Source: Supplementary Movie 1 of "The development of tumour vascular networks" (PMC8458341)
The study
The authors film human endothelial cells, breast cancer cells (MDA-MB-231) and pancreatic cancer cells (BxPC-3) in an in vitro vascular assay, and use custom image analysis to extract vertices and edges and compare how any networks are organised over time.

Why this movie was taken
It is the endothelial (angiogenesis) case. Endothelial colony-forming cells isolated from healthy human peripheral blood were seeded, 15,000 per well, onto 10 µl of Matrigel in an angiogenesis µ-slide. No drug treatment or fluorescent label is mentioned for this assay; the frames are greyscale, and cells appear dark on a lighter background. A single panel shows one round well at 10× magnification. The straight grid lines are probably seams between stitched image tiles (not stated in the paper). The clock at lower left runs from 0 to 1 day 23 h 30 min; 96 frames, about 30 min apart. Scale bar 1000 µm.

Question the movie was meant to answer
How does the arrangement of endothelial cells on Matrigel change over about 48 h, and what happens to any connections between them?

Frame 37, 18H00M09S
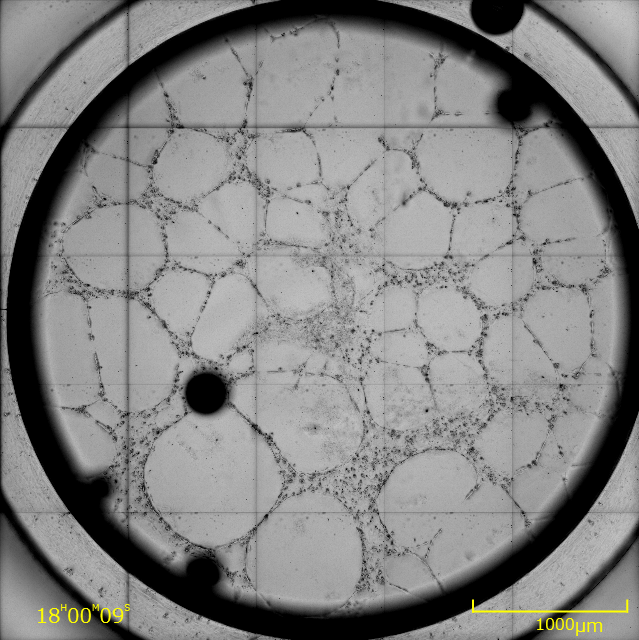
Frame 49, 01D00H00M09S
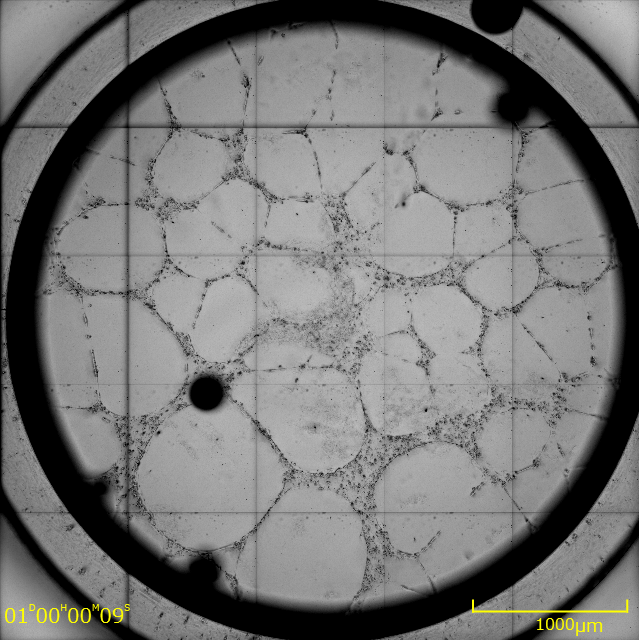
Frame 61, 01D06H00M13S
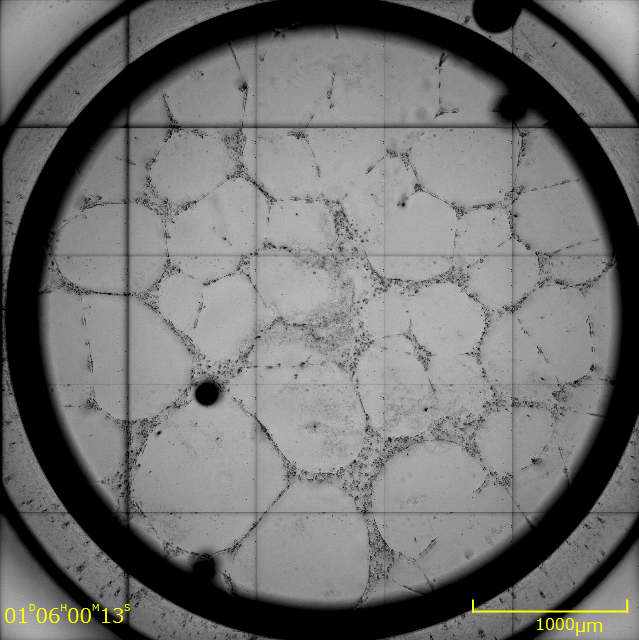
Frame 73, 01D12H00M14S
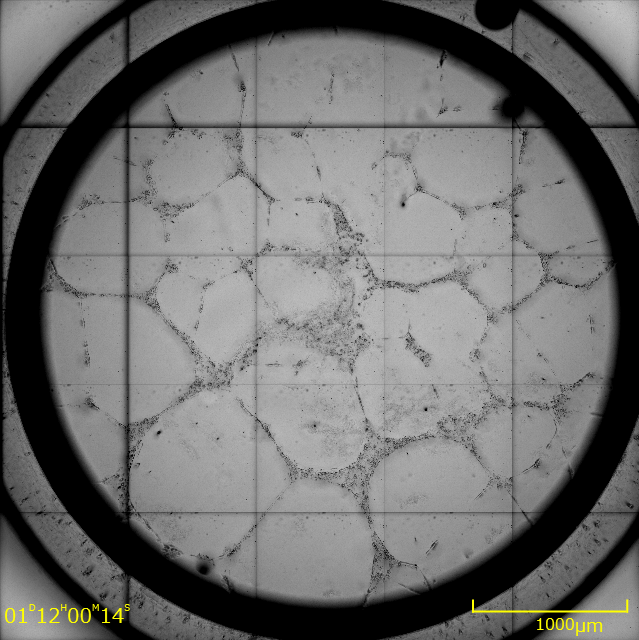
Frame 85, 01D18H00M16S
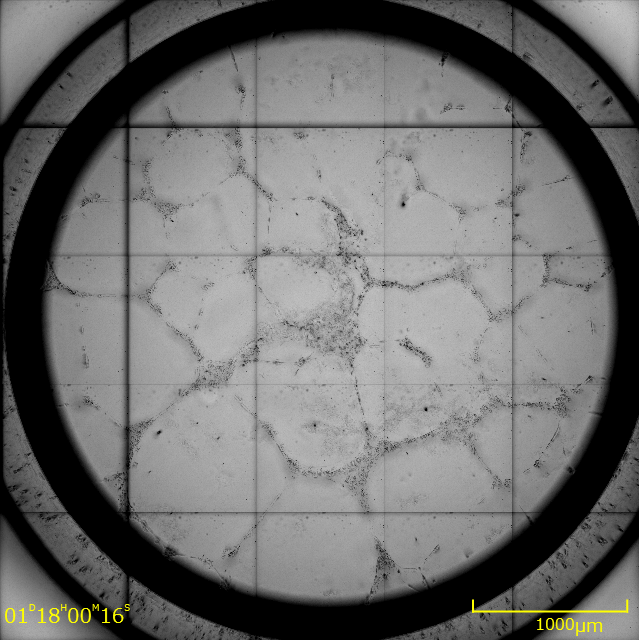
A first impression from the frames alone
Late breaks leave cord pieces in line with almost no recoil. Seen: after the left-wall cord opens at about 15 h, its segments stay aligned on the original path for more than 30 h. A row near the right wall and the free end of the large mesh's rim also barely retract. By contrast, the strand that broke below the bubble at about 3 h pulled back to its rims within hours. Established: a tensed cord that is weakly held to its substrate should shorten when cut. Inference: cords may change from tension-dominated and weakly anchored to strongly anchored, perhaps along matrix laid down by the cells, or their contractility may decline. Either would change the reading of late failure from snapping under tension to thinning in place.

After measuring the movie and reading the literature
Some broken cords stay put, early or late
When strands of blood-vessel-forming cells on gel break, most gaps measured here widened slowly and pieces could stay lined up for many hours, but this was true of one of two early breaks as well as four of five late ones, so a switch over time from snapping back to staying put is not shown.

The test that the finding needs is a comparison of gap opening after early and late breaks in matched cords. I could run it only unmatched. In the first four hours, one of two early gaps and one of five late gaps opened fast. That leans weakly towards the first reader but is far from the clean contrast claimed. Laser cuts, matrix stains and a myosin block cannot be run from a movie.

The stranded pieces are real. The left-wall cord opens at about 13-15 h and its pieces stay in a row to the end, drifting 2.6-4.2 µm/h. They are not fixed: they move 77-100 µm while static marks stay put. Two of the three cited examples need correcting. The lower end of the right-wall cord does pull into its node, and the free end of the large mesh's rim was left by a shrinking bubble, not by a cut.

Counter-cases exist in both directions. A lower-right strand lost its last bridge at about 7-7.5 h, yet its gap grew only 3 px in four hours and one part stayed in line until about 42 h. A thick cord failing at about 38.5 h opened 68-84 µm in two hours. The early strand used as the contrast opened by far the fastest, 54.5 px in four hours; its mesh was dilating at about 5.5 px/h, which explains part of that but not all. Another early strand vanished too quickly to score.

Motion in the well also declines with time, and the large mesh's lower rim thins in place between 27 and 36 h, in keeping with the paper's late drop in edge thickness. Falling contractility therefore remains a serious rival.

I favour local geometry on a yielding gel, with declining activity on top, at about 60%. That mechanism is inferred. A gain of anchoring is untested and not needed by these data.

The paper reports only that the endothelial network breaks down after 24 h. Fig. 1a shows similar fragments in another endothelial well without comment; Figs 2 and 3 plot graph measures only. The two cancer-cell movies showed no stranded rows in sampled frames. The nearest published account describes clusters on Matrigel that break and retract by creep. What remains is a modest variant: in one well, some leftovers stay in line.

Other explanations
1. Declining contractility or cell health with time (about 25% as the main cause; likely contributes). FOR: 4 of 5 late gaps slow; motion slows; the large mesh's lower rim thins in place, darkness 0.83 to 0.07 over 27-36 h while one other cord, used as a contrast control, rose 0.69 to 1.06. AGAINST: the thick cord opened 68-84 µm in 2 h at about 38.5 h; an early strand was already slow; isolated pieces still jiggle about 1 px/h, though tracking noise contributes to that.

2. Anchoring gained with time, for example on matrix laid down by cells (about 10%). FOR: aligned pieces last over 24 h; late gaps mostly slow. AGAINST: a strand broken at about 7 h already behaves so; the left-wall row moved 77-100 µm while static marks did not. Untested: no matrix stain.

3. Artefact (about 5%). Seams and dust stay fixed. Fading biases late gap edges, visible as threshold dependence in the thick cord, but does not create the rows.

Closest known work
Nearest: PMC6834294 (opened). Matrigel patterning by contractile cells, including endothelial cells: 'long and narrow clusters eventually break and retract, letting the adjacent holes merge', by elastoplastic creep with cells and matrix moving together. Same: cord breakage and hole growth on Matrigel. Left as new: aligned leftovers that persist many hours instead of retracting; in the passages read there was no early/late comparison.

PMC4133044 (opened): model of cell-matrix strain feedback; cites ECM ribbons around endothelial cells on Matrigel. A possible basis for alignment; nothing on cord breaks in the passages read.

PMC6327038, PMC10721650, PMC9600603 (abstract openings only): background.

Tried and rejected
Phase correlation on blank patches for drift: failed where cells dominated; replaced by speck templates, where faint specks also gave unreliable matches. Automatic gaps over long times: lost or jumping for L6, L7, L9 and parts of L5 and the lower-right strand; short windows at three thresholds used instead. Top-left and top horizontal early strands set aside: they merged into nodes or vanished between frames; the top horizontal strand vanished quickly, which would favour fast early breaks if counted. Mesh-rim tip: threshold-dependent, not used. Statistics early versus late: too few events, lengths and thicknesses unmatched. My first version gave 110 µm for the thick cord in 2 h; the three-threshold test lowers it to 68-84 µm.

